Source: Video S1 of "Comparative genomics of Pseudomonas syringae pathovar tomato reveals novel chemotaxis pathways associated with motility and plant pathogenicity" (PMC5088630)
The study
The authors characterise the chemosensory system of Pto, a foliar bacterial pathogen of tomato. They disrupt the kinase genes cheA1 and cheA2 of its two main chemotaxis gene clusters and test motility and behaviour on plants.

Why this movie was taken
It is the reference in a set of three movies; the other two show cheA1 and cheA2 disruption mutants. It shows strain Pto1108, taken to be wild type (the caption names no mutation; the strain list gives it an empty plasmid), in liquid rich KB medium. The methods text says dark-field microscopy at 400x, although the frames have a bright tan background. There is a single panel, with no fluorescent marker or stain mentioned; colours report nothing specific. No clock, scale bar or label is printed; frame interval and duration are not stated. The file has 1086 frames.

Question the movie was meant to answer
Do individual cells of this strain move in liquid medium, and if so, what are their paths like, including any changes of direction?

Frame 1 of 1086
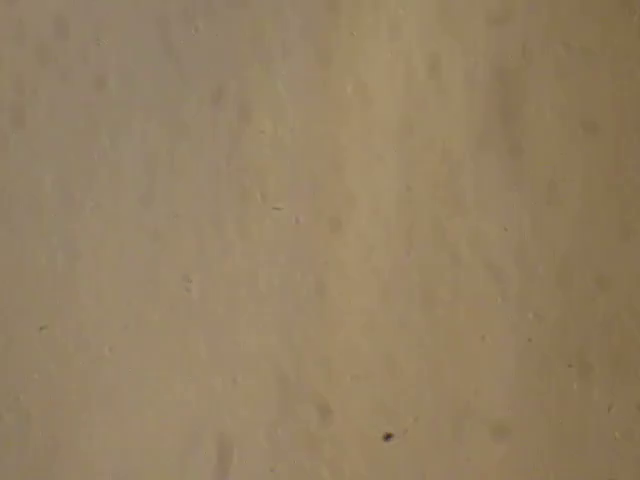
Pto cells are rods a few micrometres long that swim with a small tuft of flagella at one pole. From work on other pseudomonads, each flagellum is a helical filament turned by an ion-driven rotary motor in the envelope. Receptors control the kinase CheA, which phosphorylates CheY; CheY-P binds the motor and makes it switch rotation. With polar flagella, switching typically turns pushing into pulling, so cells reverse or turn sharply rather than tumbling like *E. coli*. Pto has two main chemotaxis clusters, and the companion movies disrupt cheA1 or cheA2. Here both kinases are presumed intact, so this strain sets the baseline. No gradient is described in the KB broth, so turns would mostly reflect spontaneous switching rather than navigation toward a source.

The cells are sparse and mostly separate, so individual paths should be traceable. A few show as short, thin, dark rods or specks lying at different angles, with no shared orientation to suggest alignment by flow. Two small bodies lie close together and could be neighbours or a dividing pair. Fainter specks may be cells at other depths. The flagella are not resolved, and one still frame cannot tell swimming from Brownian motion or drift; the large dark particle, probably not a cell, may help reveal drift.

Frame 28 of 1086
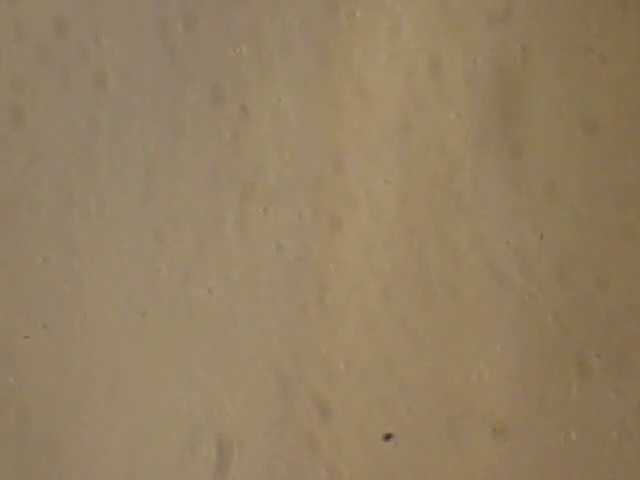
Individual Pto cells are changing position independently, which fits swimming driven by their own flagella better than one shared current. The close pair noted earlier separates: one body shifts away to one side while its partner, probably the dark speck now lying alone, moves the opposite way. They were therefore more likely neighbours, or daughters already free of each other, than a cell still dividing. The rod near the left edge shifts only slowly, by about a body length or two, so it may be swimming weakly or just diffusing. The rod near the centre is no longer at its starting place, having swum off or left the focal plane.

The large dark particle stays put, so the view itself is steady, but if it is stuck to the glass it cannot rule out flow, and I would trust it less as a drift marker than I suggested. No reversal or sharp turn can be followed yet, so motor switching through CheA and CheY-P remains untested here.

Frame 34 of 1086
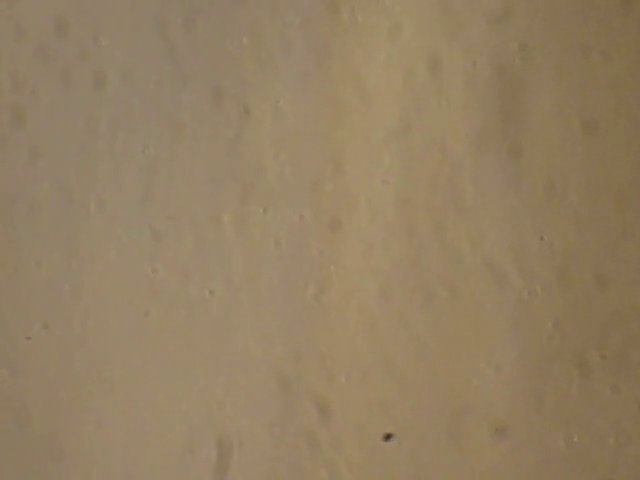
Most Pto cells hold nearly the same positions over this very short interval, typically shifting by less than half a body length, so no swimming run or reversal can be read. The rod near the left edge shifts by less than its own length and appears to tilt slightly, and the dark cell on the right barely moves; Brownian jostling or weak swimming could explain both. A fainter cell on the left may have moved about a body length or two, but its outline is too weak to follow securely. The small body beside the dark cell on the right is lost from view, so it may have swum off or left the focal depth.

The cells keep much the same mix of dark and bright-centred appearances, so there is no sign that the focus shifted for all of them together. A cell that changes contrast or fades has more likely moved a little in depth on its own. Disappearance alone is still weak evidence of swimming, and that includes the central rod I mentioned earlier. The nearly stationary cells also argue against strong bulk flow, unless they are attached to the glass. Motor switching remains untested.

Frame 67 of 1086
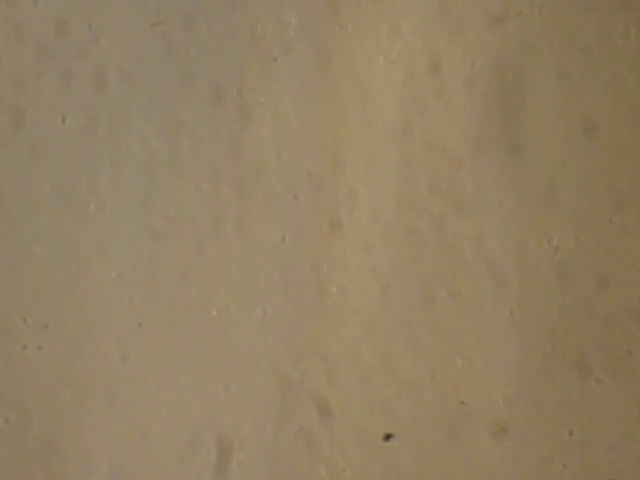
Pto cells in this liquid film behave unevenly: some swim steadily while others barely move. The clearest swimmer near the left is a rod that covers about four body lengths, first down the view and then bending to the right, with its body turning to stay lined up with its path. A polar flagellar tuft pushing or pulling the rod along its long axis would produce this. Over the same frames a cell nearer the centre runs about five body lengths upward, roughly twice as fast, and another far to its right also runs upward and to the right.

A rod at upper left comes into view partway through the interval, then shifts by less than its length and tilts slightly, as expected from Brownian jostling or weak swimming. Two small bright cells left of centre move slowly down the view without visible turns, but with other cells running upward they are better read as slow swimmers than as a sign of local drift. Near the left edge, four specks now lie where two stood out; arrivals are far likelier than division, which is much slower. With no secure reversal to follow, motor switching through CheA and CheY-P remains unproven here.

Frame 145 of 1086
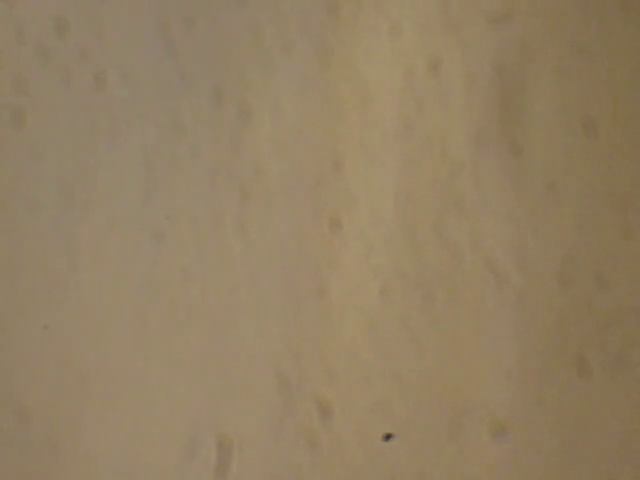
A Pto cell now reverses along its own long axis. A slanted rod left of centre swims obliquely down for about three body lengths, stops, backs up over about two, and then sets off again close to its first heading for about nine more. Its body stays lined up with the path and never turns around, which is what a polar motor switching from push to pull and back would produce, probably through CheY-P. The first turnaround is followed step by step with no other cell on the path; the rod is faint for a moment at the second, so that link is a little less secure.

Other cells hardly travel. At upper left, the rod from earlier shifts by about its own length and tilts, with no run, and a cell below it stays put until just before the end, so it is probably attached. Near the left edge, small bodies appear, regroup and vanish around one speck that never moves; that speck may be debris or a stuck cell, so I should not count all four as arrivals.

Almost every cell then fades at once while the large particle stays sharp. That is probably lost fine detail in the recording, not cells stopping, dying or leaving together.

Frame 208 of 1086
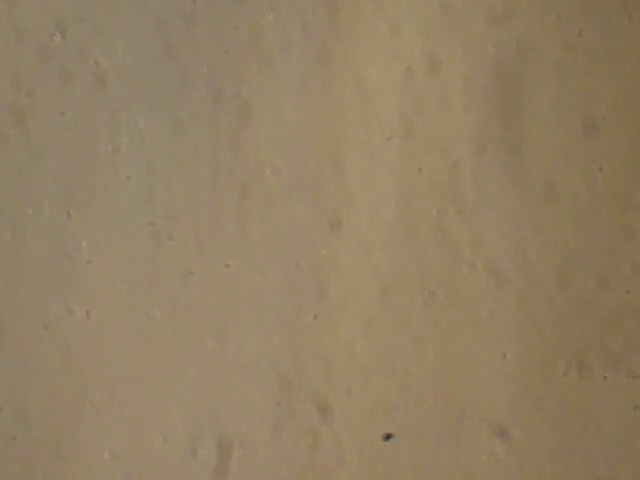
Pto cells reappear scattered across the liquid soon after the fade, which supports a recording loss rather than a real departure. Several then cross the view fast enough to be followed as true runs. A rod on the left swims left and upward in a nearly straight line for about seven body lengths in some twenty frames, with its body along the path. At upper right another goes left over eight or nine body lengths, and a third in the centre goes down and to the left over a similar distance. Such speed and such different headings fit flagellar swimming and not a shared current, while the large particle and a small speck near the left edge stay put.

One dark cell left of centre behaves differently: it comes into view, then holds its place with little change for about the last half of the interval while neighbours come and go. It is probably held at the glass by a pole or flagellum, or is not swimming. A second body appears close beside it and soon lies farther off, more likely a passing swimmer than a daughter.

The fixed speck briefly looks elongated as another body lies against it, so it is probably debris or a stuck cell. I see no secure reversal in this stretch.

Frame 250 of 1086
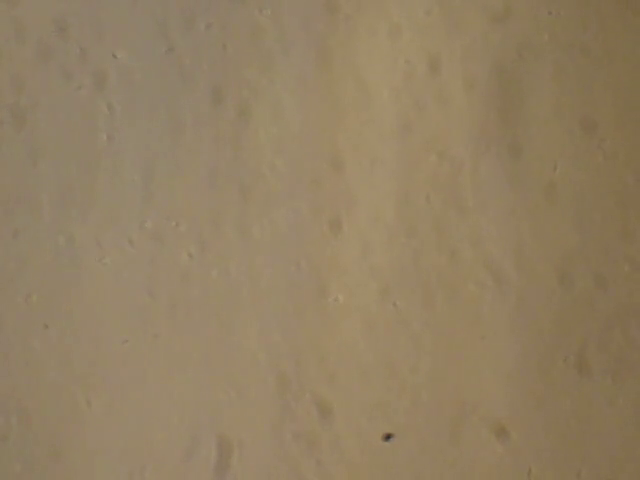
Pto cells swim at very different speeds side by side, and their paths diverge. The fastest on the left first heads left and down, then turns sharply, by very roughly a right angle and without a visible stop, and runs straight down for about six body lengths with its body along the path. A turn like that can follow a brief motor switch, but a flexing tuft or a touch of the glass could also do it. Farther up, another cell runs up and to the right over four body lengths.

Slower cells also hold steady headings. Two separate rods left of centre move a few body lengths down and to the right without turning, and a third cell nearby moves left and slightly up over most of the interval, while the speck at the left edge stays fixed. Persistent, differing headings fit flagellar swimming better than Brownian jostling or a uniform current.

One body on the left appears to move left, then about midway a body from that spot heads back right over several body lengths. This is a possible reversal, but the cell is lost for a few frames at the turn among close neighbours, so a swap of identity remains possible. The cell I thought held at the glass stays put at first, then shifts by about a body length and fades to a bright spot, so firm attachment now looks less likely.

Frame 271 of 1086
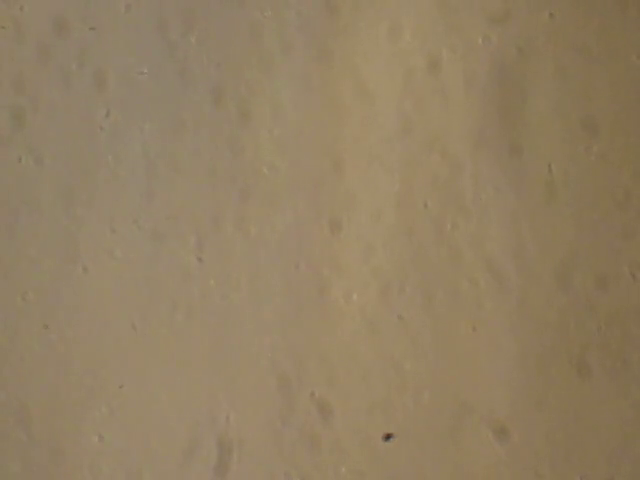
Pto cells keep following separate paths, and one now bends its course. The upper-left rod first moves obliquely down and to the right, then from about midway lies almost flat and continues right. Its body and path turn together, as expected of a swimming rod pushed or pulled along its long axis. The turn is well under a right angle, so it is not a reversal; rotational diffusion, swimming near glass or a brief motor event could each cause it, and CheY-P switching cannot be inferred.

Just below, two neighbouring cells approach one another, the lower moving up and left while the upper creeps down, roughly halving their gap. A third cell near the left edge also moves slowly downward, and a rod left of centre edges right. Such differing directions argue against one uniform current, though these slow shifts could include Brownian motion. The stationary speck and the scarcely moving rod on the right show that not every body swims. The earlier candidate reversal remains unconfirmed.

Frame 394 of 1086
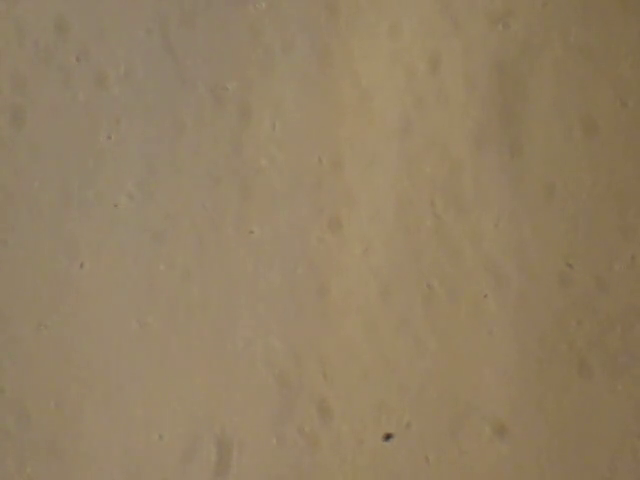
A Pto cell turns back twice along its path, a well-followed example of reversing. At upper left, a rod angled down and to the right moves that way, then backs up and to the left in steps over about three body lengths while its body initially keeps its tilt. It stops for a few frames, its body swings nearly flat, and it then runs right and slightly up for about six body lengths, faster than before and with its body along the path. No other cell touches it at the second turn, so one identity is likely there. Retracing without turning around is what a polar motor would produce on switching between push and pull, probably through CheY-P; the swing during the stop may be Brownian rotation.

The two neighbouring cells that had approached now separate: one creeps left while the other moves down and right. The rod left of centre keeps its slow heading down and right for about half the interval before it is lost.

A cell below them stays within about a body length throughout, wobbling and tilting, so it is probably loosely held or not swimming. The earlier scarcely moving rod on the right also stays in its place, although it becomes fainter. Their near-constancy beside the travelling cells argues against a uniform current.

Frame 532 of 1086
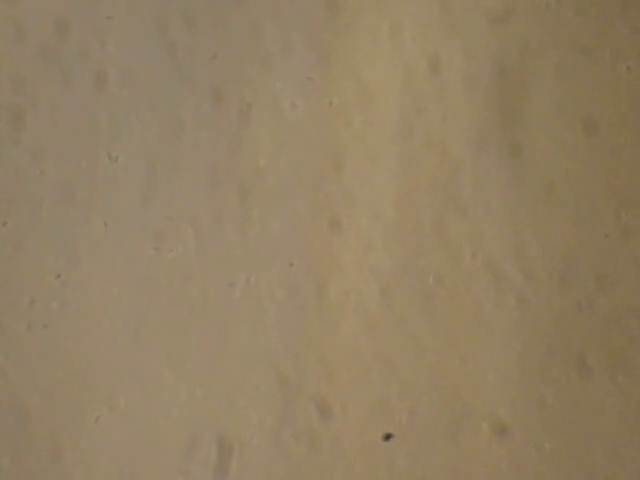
Pto cells show how widely swimming effort varies. One rod on the left runs obliquely down and to the right for about ten body lengths without a turn, and shortly afterwards another crosses the same region leftward over a similar distance, still faster. Both lie along their paths, as expected of rods driven by a polar tuft turning steadily one way. Opposite runs through the same patch of liquid cannot come from a shared current.

Between them, the cell I thought was held or not swimming creeps left and slightly up over about three body lengths, roughly a tenth as fast, while its body goes from nearly upright to almost flat as the path bends left. Weak propulsion fits this, and so that earlier reading looks wrong; the gradual bend is more like rotational diffusion or swimming near glass than a motor reversal. It is lost late on, and the similar rod lower down may be another cell.

At upper left, two rods approach from different sides and end side by side in a V, shifting slightly downward together. They meet as separate bodies, so this is an encounter rather than division; collision, brief contact or chance overlap in depth could each produce it. These followed cells do not reverse.

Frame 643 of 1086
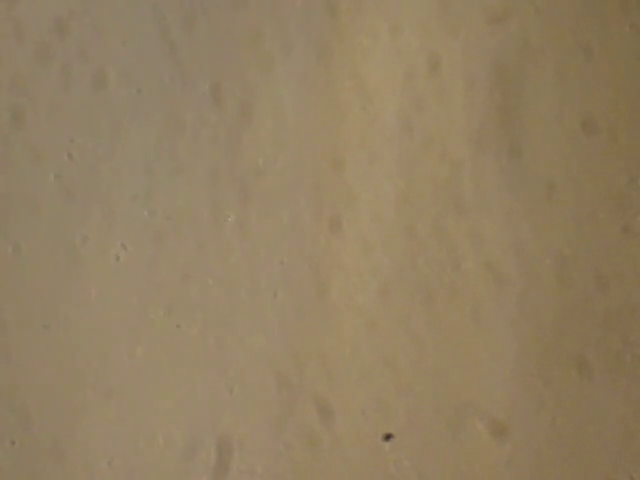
A Pto cell switches from sitting still to swimming. The rod lower on the left stays within a body length for most of the interval while its body wobbles and turns nearly flat; then it sets off to the right along its own axis for about five body lengths in some twenty frames, and slows almost to a stop. It was therefore a cell with working flagella that had been paused or loosely held, not a non-swimmer. Its motors may have restarted, or a tether at the glass may have let go.

The V-shaped pair does not last. Only one rod can be followed from that spot, so the contact was probably a brief meeting or a chance overlap rather than lasting adhesion. That rod travels left and slightly down at a fairly steady pace, and its body becomes nearly flat as its path levels out. It then slows almost to a stop and seems to back up and to the right by about a body length, tilting again. A polar motor switching direction could do this, but the slow approach and short return also fit a weak swimmer jostled by Brownian motion.

Late on, the rod that had just stopped and another below the centre of this group roughly halve their gap, which again is an encounter and not division. The fixed speck has not moved.

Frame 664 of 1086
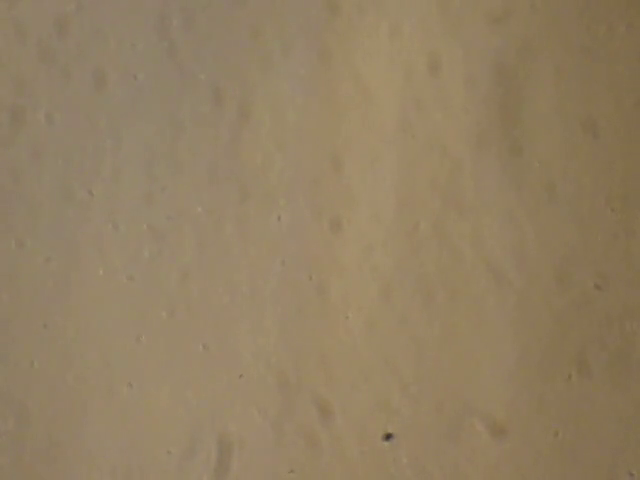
Pto cells meet only briefly and then go their own ways, and some seem to start and stop. The two rods that had just approached each other below the centre of the left-hand group part in sequence: the upper one moves upward and then nearly halts, while the lower one holds still at first and later travels down and right. Two close cells at upper left also diverge, one going up and left before stopping, the other down and slightly right before slowing. This weakens both adhesion and shared drift as explanations.

The longest run belongs to a rod to the right of this group. It swims steadily upward for about six body lengths, lined up with its path, then stops within a few frames and holds its place. Another cell barely moves at first, then goes left and down for roughly four body lengths without turning. Directed travel of this kind fits flagellar swimming, and the opposite headings exclude a common current. A motor pause would explain the abrupt stops: in *P. putida*, which also has a polar tuft, the flagella can cease turning and halt the cell (PMC5711944). Contact with the glass is another possibility. None of these followed cells clearly backs up.

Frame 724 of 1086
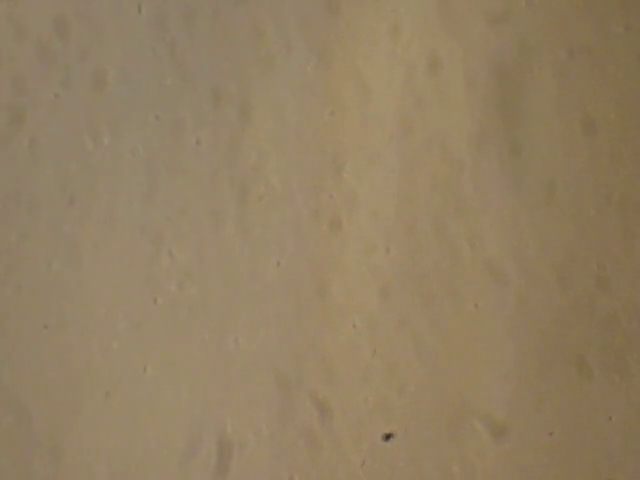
Pto cells show a run, a pause and a new run, and beside it a reversal. A rod at upper left swims down and to the right along its own slanted axis for roughly five body lengths, then holds almost still while its body swings to a steeper tilt. It then sets off again, straight down, for about six body lengths and stops. The positions join up without a gap, so this is one cell. A motor that stops while Brownian rotation resets the heading would give this path; contact with the glass could do the same. The body keeps turning during the pause, so the recording is not simply frozen.

Higher up, a small flat rod creeps right by about a body length, then shoots back left along the same line for about five, its body staying flat. Backing along the long axis without turning around fits a polar motor switching direction, probably through CheY-P. Partway it crosses a second cell heading upward, and both continue on their straight courses, so a swap is unlikely but not excluded. That upward swimmer goes slowly and then faster until it leaves the view.

These simultaneous headings exclude a shared drift, while the fixed speck stays put.

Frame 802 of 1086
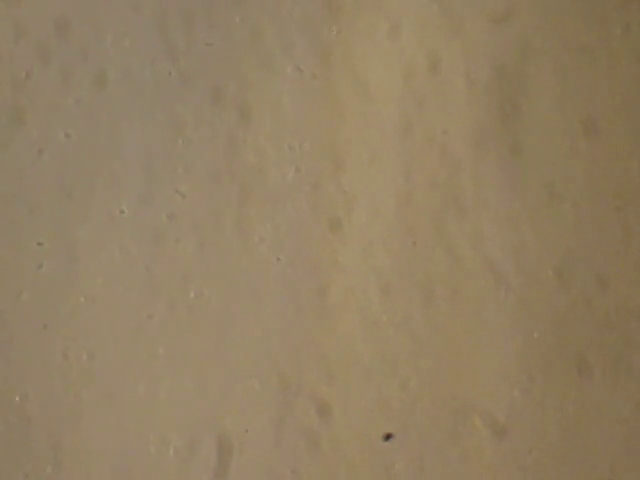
Pto cells give a steady straight run on the left. Over the second half of the interval, a rod at upper left travels down and to the right along its own slanted axis, covering about five body lengths in nearly equal steps with no turn, pause or backing up. Uninterrupted travel with the body lined up along the path fits a polar flagellar motor turning one way throughout, without a switch.

Other cells run in quite different directions and up to three times as fast. Near the left edge one swims down and to the left for about nine body lengths, and right of centre another goes up the view for about a dozen. Other cells low in the centre creep down and right, but with tracked cells across the field showing no net displacement, they are slow swimmers or jostled cells rather than markers of drift. The spread of speeds suggests cells differ in how strongly they are propelled, or in how close they lie to the glass.

A central dark cell stays within about a body length throughout, and a bright-centred cell to its left holds its place from about midway. They are probably loosely attached or not swimming. None of these cells retraces its path.

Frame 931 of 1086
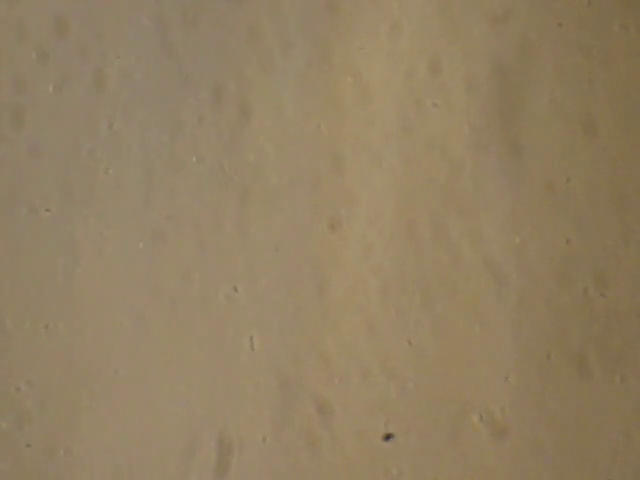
A Pto cell gives a smooth arc rather than a reversal. The rod that ran straight before keeps swimming at nearly constant speed for about a dozen body lengths. Its course bends steadily from obliquely down and right to almost straight down, while its body swings from slanted to nearly upright. Constant speed with a gradual, one-way bend suggests uninterrupted motor rotation. Swimming close to glass curves paths like this: in *P. putida*, pushing cells curve one way and pulling cells the other near a solid surface (PMC5711944). Rotational diffusion is an alternative.

Meanwhile, a cell at upper left first creeps slightly left, then runs upward about five body lengths over the second half. Near the centre another cell goes down and right over eight body lengths in some twenty-five frames, about three times the pace of the curving rod. A dark cell beside the curving rod's path stays within a body length or two. These simultaneous headings and speeds show independent swimming rather than a current. The curving rod never retraces its path, so no motor switch needs to be invoked for it.

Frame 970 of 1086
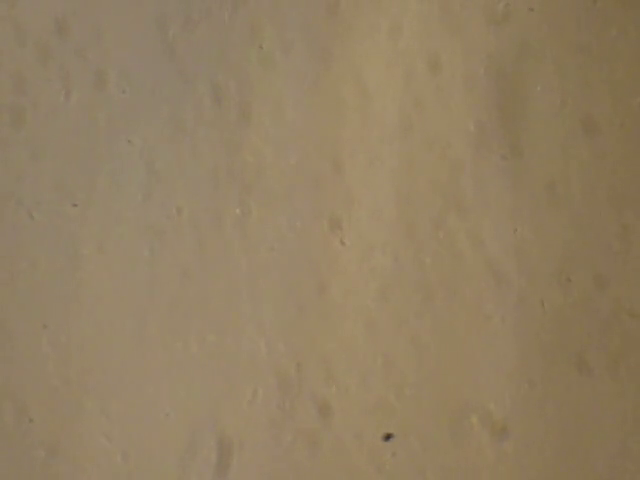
A Pto cell reverses in clear view. The rod at upper left creeps left and upward by somewhat more than a body length, slows almost to a stop, then heads back down and to the right. It passes close to its starting point and goes on, covering about four or five body lengths in all, several times faster than on the way out. Its body stays slanted along the path, so it backs up rather than turning around. Polar motors switching between pushing and pulling would do this, probably through CheY-P. In *P. putida*, a reversal can also change the swimming speed, and cells with the tuft wrapped round the body are slower than those pushing or pulling (PMC5711944). The position steps are continuous, though a fainter cell passes nearby, so an identity swap is unlikely but not excluded.

Farther right, a slanted rod swims up and to the left for about five body lengths, halts for some ten frames while its body swings upright, and then starts straight upward: a pause with a new heading and no backing up. The long curving rod meanwhile keeps swimming straight down at a similar pace, nearly upright, until it grows faint. A small cell near the left edge only jitters within about a body length from midway. A changing current therefore explains the turnaround poorly.

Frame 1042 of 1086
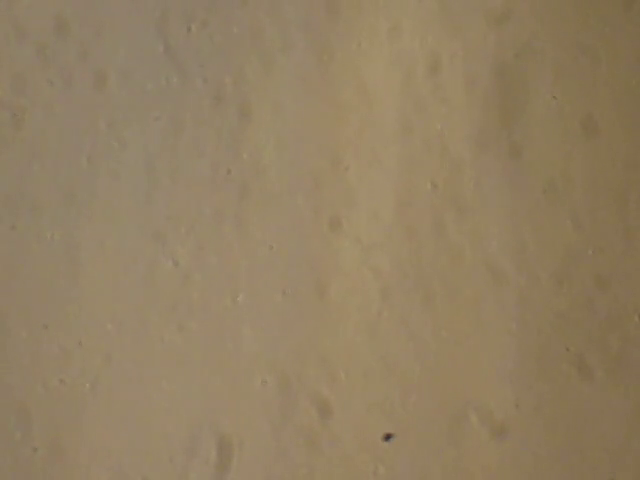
Pto cells again travel in opposite directions at once, as expected of independent flagellar swimming. The rod that had paused and swung upright now runs almost straight up for about eight body lengths in some thirty frames, its body along the path, and then stops within a few frames. A restart on a new heading followed by another stop fits a polar motor that pauses as well as turns.

The slanted rod at upper left, probably the one that had just turned around, hardly moves at first. It then creeps left by a little over two body lengths and slows almost to a stop before it is lost. Its body swings from slanting one way to slanting the other as the path bends from slightly upward to slightly downward. If it is the same cell, this would be a second turnaround, fitting repeated motor switching through CheY-P, but the move is slow and Brownian motion could contribute.

Below it, a flat rod moves right, then bends downward over about four body lengths. Its body tilts with the path, without backing up, until it can no longer be followed. A smaller cell lower still creeps right and nearly stops, where another faint body may join it. No uniform drift can explain these opposed paths.

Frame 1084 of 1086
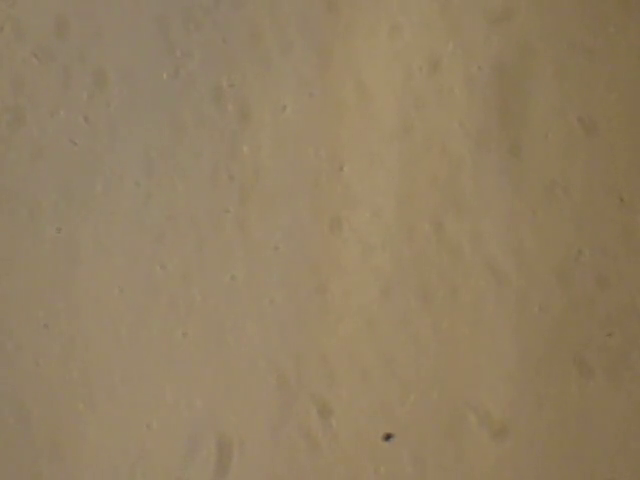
A Pto cell gives one more clear reversal as the movie ends. At upper left, a slanted rod runs fast up and to the left for about five or six body lengths in a dozen frames, stops, and then goes back down and to the right along nearly the same line for about three, at about a quarter of the speed and slowly quickening. Its body stays slanted along the path, so it backs up rather than turning around, as a polar motor switching between push and pull would make it do, probably through CheY-P. A second rod beside it later heads up and left, opposite to the first.

Right of centre, another cell makes the longest fast run of the movie, about twenty body lengths up the view with only a slight sideways bend. A flat rod moves right and slightly up in two advances separated by a near stop, which fits a motor pausing. Beside these, a dark cell between the paths and one lower near the left edge stay within about a body length and are probably jostled, loosely held or not swimming.

Over the whole movie, cells swim individually on straight or gently curved paths, with some pauses and several reversals along the body axis. These fit CheY-P switching, but its dependence on CheA1 or CheA2 can be judged only against the mutants.

